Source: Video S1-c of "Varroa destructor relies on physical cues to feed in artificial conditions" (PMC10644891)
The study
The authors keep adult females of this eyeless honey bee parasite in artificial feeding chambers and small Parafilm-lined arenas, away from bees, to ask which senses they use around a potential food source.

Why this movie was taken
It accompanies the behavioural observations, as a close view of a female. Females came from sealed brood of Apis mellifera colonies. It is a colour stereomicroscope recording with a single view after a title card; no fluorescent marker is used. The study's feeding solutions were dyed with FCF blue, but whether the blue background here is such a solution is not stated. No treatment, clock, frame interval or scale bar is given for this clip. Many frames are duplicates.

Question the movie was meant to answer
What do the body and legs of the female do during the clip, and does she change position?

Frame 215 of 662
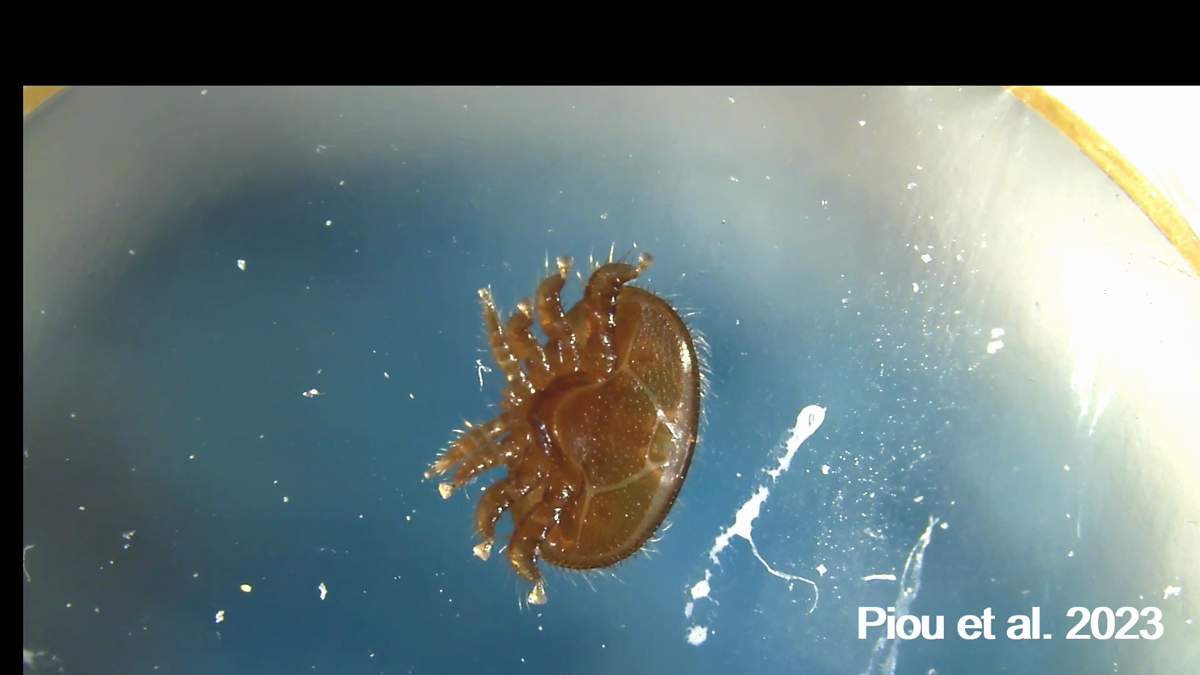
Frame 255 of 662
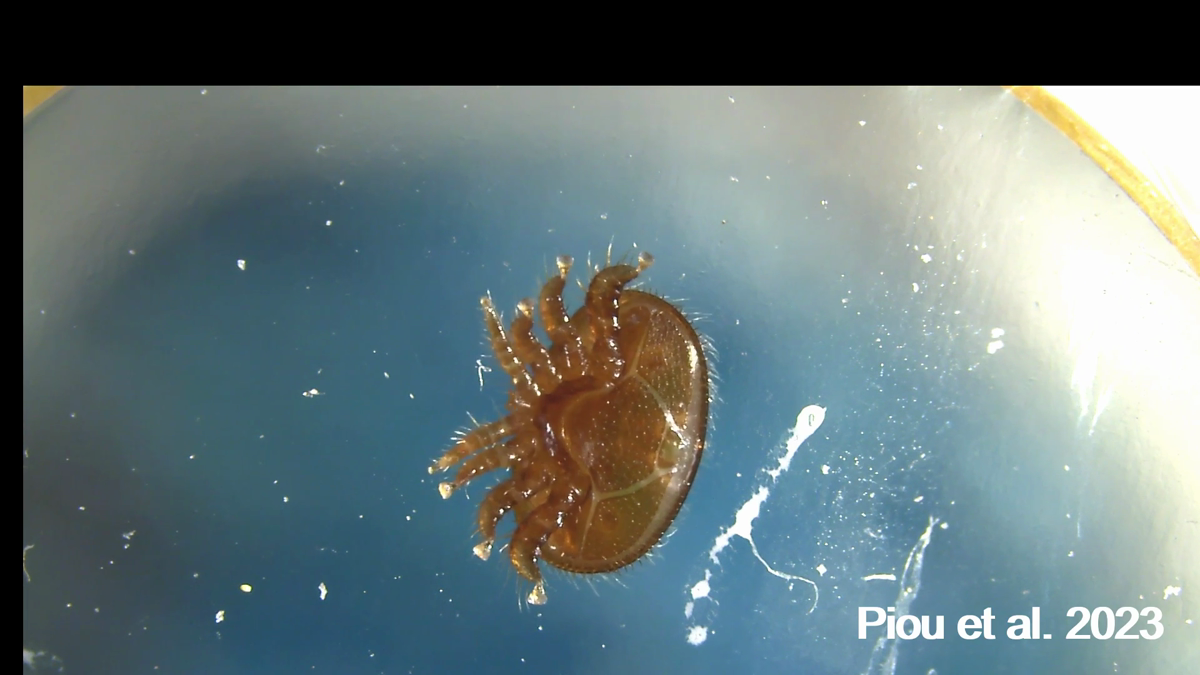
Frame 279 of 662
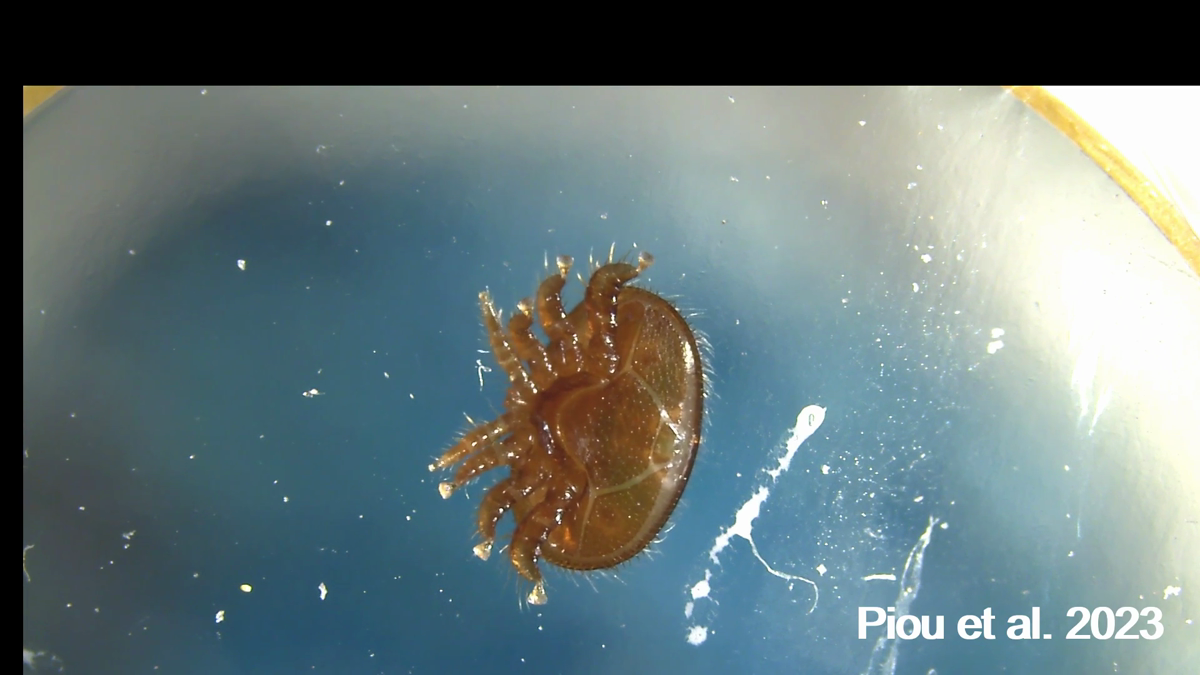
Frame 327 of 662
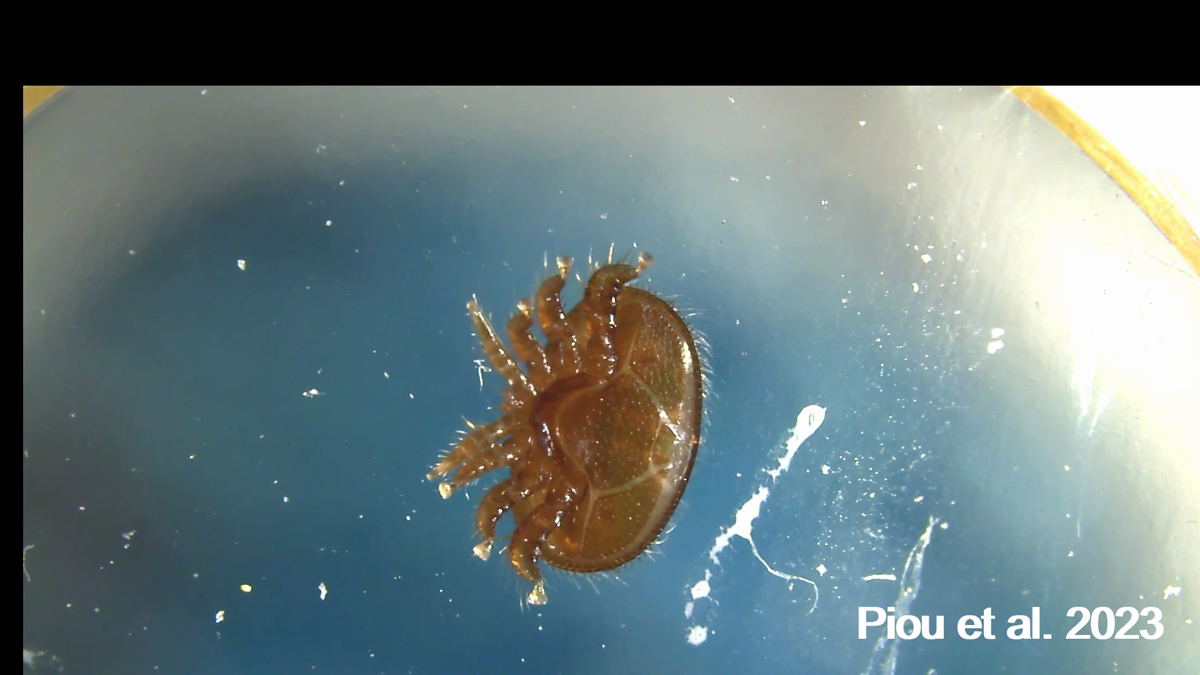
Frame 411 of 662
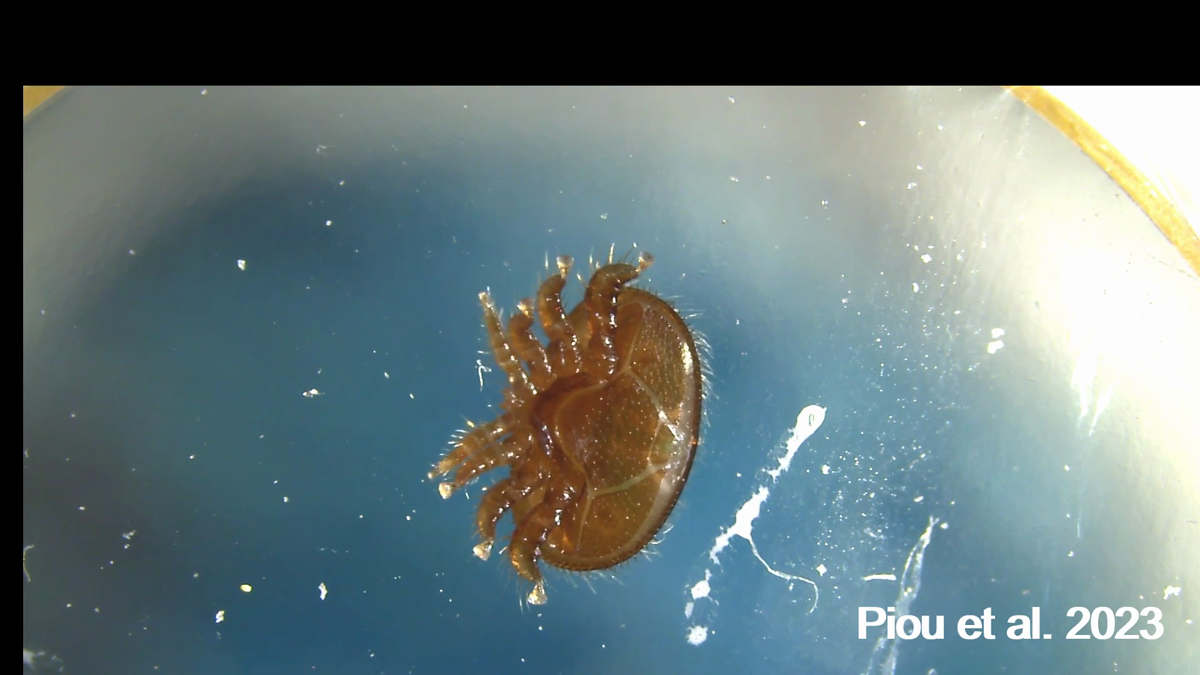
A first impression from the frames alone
The foreleg sweep may mark alternate jolts rather than being randomly optional. Foreleg sweeps were recorded at 217, 281, 363, 449 (weak), 553 and 645 (the other foreleg). These are exactly the jolts that end the short gaps, plus the first jolt. The jolts between them (255, 329, 517, 611) lack a clear sweep, with 413 the one exception. That is 6 of 6 against 1 of 5. The sweep does not simply follow jolt size: it accompanies small jolts at 217 and 281 but is missing from the large one at 255. The female may alternate two motor acts, a bracing body jolt and a jolt combined with a reach that carries the odour pit, instead of repeating one act with an optional extra. The sample is very small and the scoring came before the hypothesis but was not blind to jolts.

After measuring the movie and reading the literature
Mite's foreleg sweeps: alternation is not established
In one bee mite, a sensory foreleg swung strongly at 6 of 11 body jolts; the swings seem to fall on every second jolt, but that pattern appears only at one setting of what counts as a jolt, while a weaker link between big swings and short pauses remains possible.

The test that matters most went against strict alternation. When jolts are picked by one motion rule at different cut-offs, foreleg sweeps differ between odd and even jolts only where the rule returns exactly the reader's 11 jolts (p=0.009). With seven other counts, from 8 to 16, p is 0.23 or higher. Tests in further females, or with bee odour, cannot be run here.

What is seen is real. A Varroa female viewed from below stands with her walking feet fixed and jerks her body 11 times. Tracked against the ventral shields, the upper foreleg swings at least 6 degrees at 6 of 11 jolts, 4-5 degrees at 2 and under 3 degrees at 3. The reader's sweep list is therefore largely right. Large swings are not passive: a body shift of 8.4 px at 255 gives 4 degrees, while 3.3 px at 217 gives 21 degrees. Swing size has no significant link to jolt size.

The two-class picture is too clean. At 253, the start of supposed no-sweep jolt 255, the opposite foreleg lifts 14 px and returns while the neighbouring foot stays still. The reader counted that leg at 645, so two of five even jolts carry a sweep. At 329, a foreleg held out since 281 returns to rest.

A weaker form survives in part. Larger sweeps tend to follow shorter pauses with 9 to 11 jolts counted (rho -0.75 to -0.88), and this holds if either foreleg is used. It fails with 8 jolts and with 12 or more. The twelfth event is a half-pixel twitch at 487, which can reasonably be left out, so the link is open. It was found after looking, in one female and one clip.

Neither of the two other movies opened can test it: both show jolts, but lateral forelegs do not sort into two classes and dorsal tips are too small.

The source paper counts body pulses per arena zone; the passages and figures opened show no sweep or jolt order. The nearest other papers describe antenna-like foreleg lifting and jolting vibrations separately. The original jolting paper was not available.

My reading is a jolt with a variable reach of either foreleg, possibly larger after short pauses. Cause and any sensory use are untested.

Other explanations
1. Larger sweep when a jolt follows soon after the last one (about 20%). For: rho -0.75 to -0.88 with 9-11 jolts. Against: lost with 8, 12 or more jolts, post hoc, one female.
2. Strict alternation of two motor acts (about 7%). For: odd/even p=0.009 on 11 jolts. Against: seven other jolt counts give p>=0.23; 413 and, with the other leg, 255 break it.
3. Passive swing with the body (about 4%). Against: 8.4 px at 255 gives 4 deg, 3.3 px at 217 gives 20.6 deg. Not excluded for swings under about 4 deg.
4. Compression artefact (about 3%). For: flat plateaus and a step at 431 with a background rise suggest refreshed blocks (inferred). Against: the 13-21 deg sweeps are plain in raw frames.
5. Left/right alternation of forelegs (about 1%). Against: upper sweeps at 363 and 413 are consecutive; lower-leg amplitude shows no odd/even effect (p=0.54, noisy tracker).

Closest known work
PMC10644891 (source, passages opened) is nearest: same jolts, counted per zone; no foreleg or order analysis in the passages read. PMC10290145 (passages opened): Varroa walking vibrations; refers to jolting pulses (Hall et al. 2021) and to exploratory, antenna-like foreleg lifting, separately. PMC7349574 (passages opened): forelegs raised like antennae while walking; varnished mites lifted forelegs but mostly did not move. PMC6520597 (passages opened): foreleg sensory organ in a related mite. Left as new: graded foreleg reaches accompanying some jolts, unrelated to jolt size, in one female. Hall et al. 2021 (Entomologia Generalis) was not found and not read, so it may already mention this.

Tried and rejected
My first draft said that including the opposite leg weakens the pattern; measured, odd/even weakens (0.009 to 0.017 or 0.052) but the gap link does not. Passive swing rejected for large sweeps. Jolt size as driver: no significant link. Adding 487: odd/even p=0.82, gap rho=-0.32, p=0.34; adding 196 too: odd/even p=1.0. Dropping only 449: gap rho=-0.80, odd/even p=0.55; only jolts over 2.5 px: odd/even p=0.06, gap p=0.10. Lower-foreleg tip tracker jumps sideways about 10 px at several events; 253-255, 517, 611 and 645 were checked by eye. Lateral energy ratios uninformative.

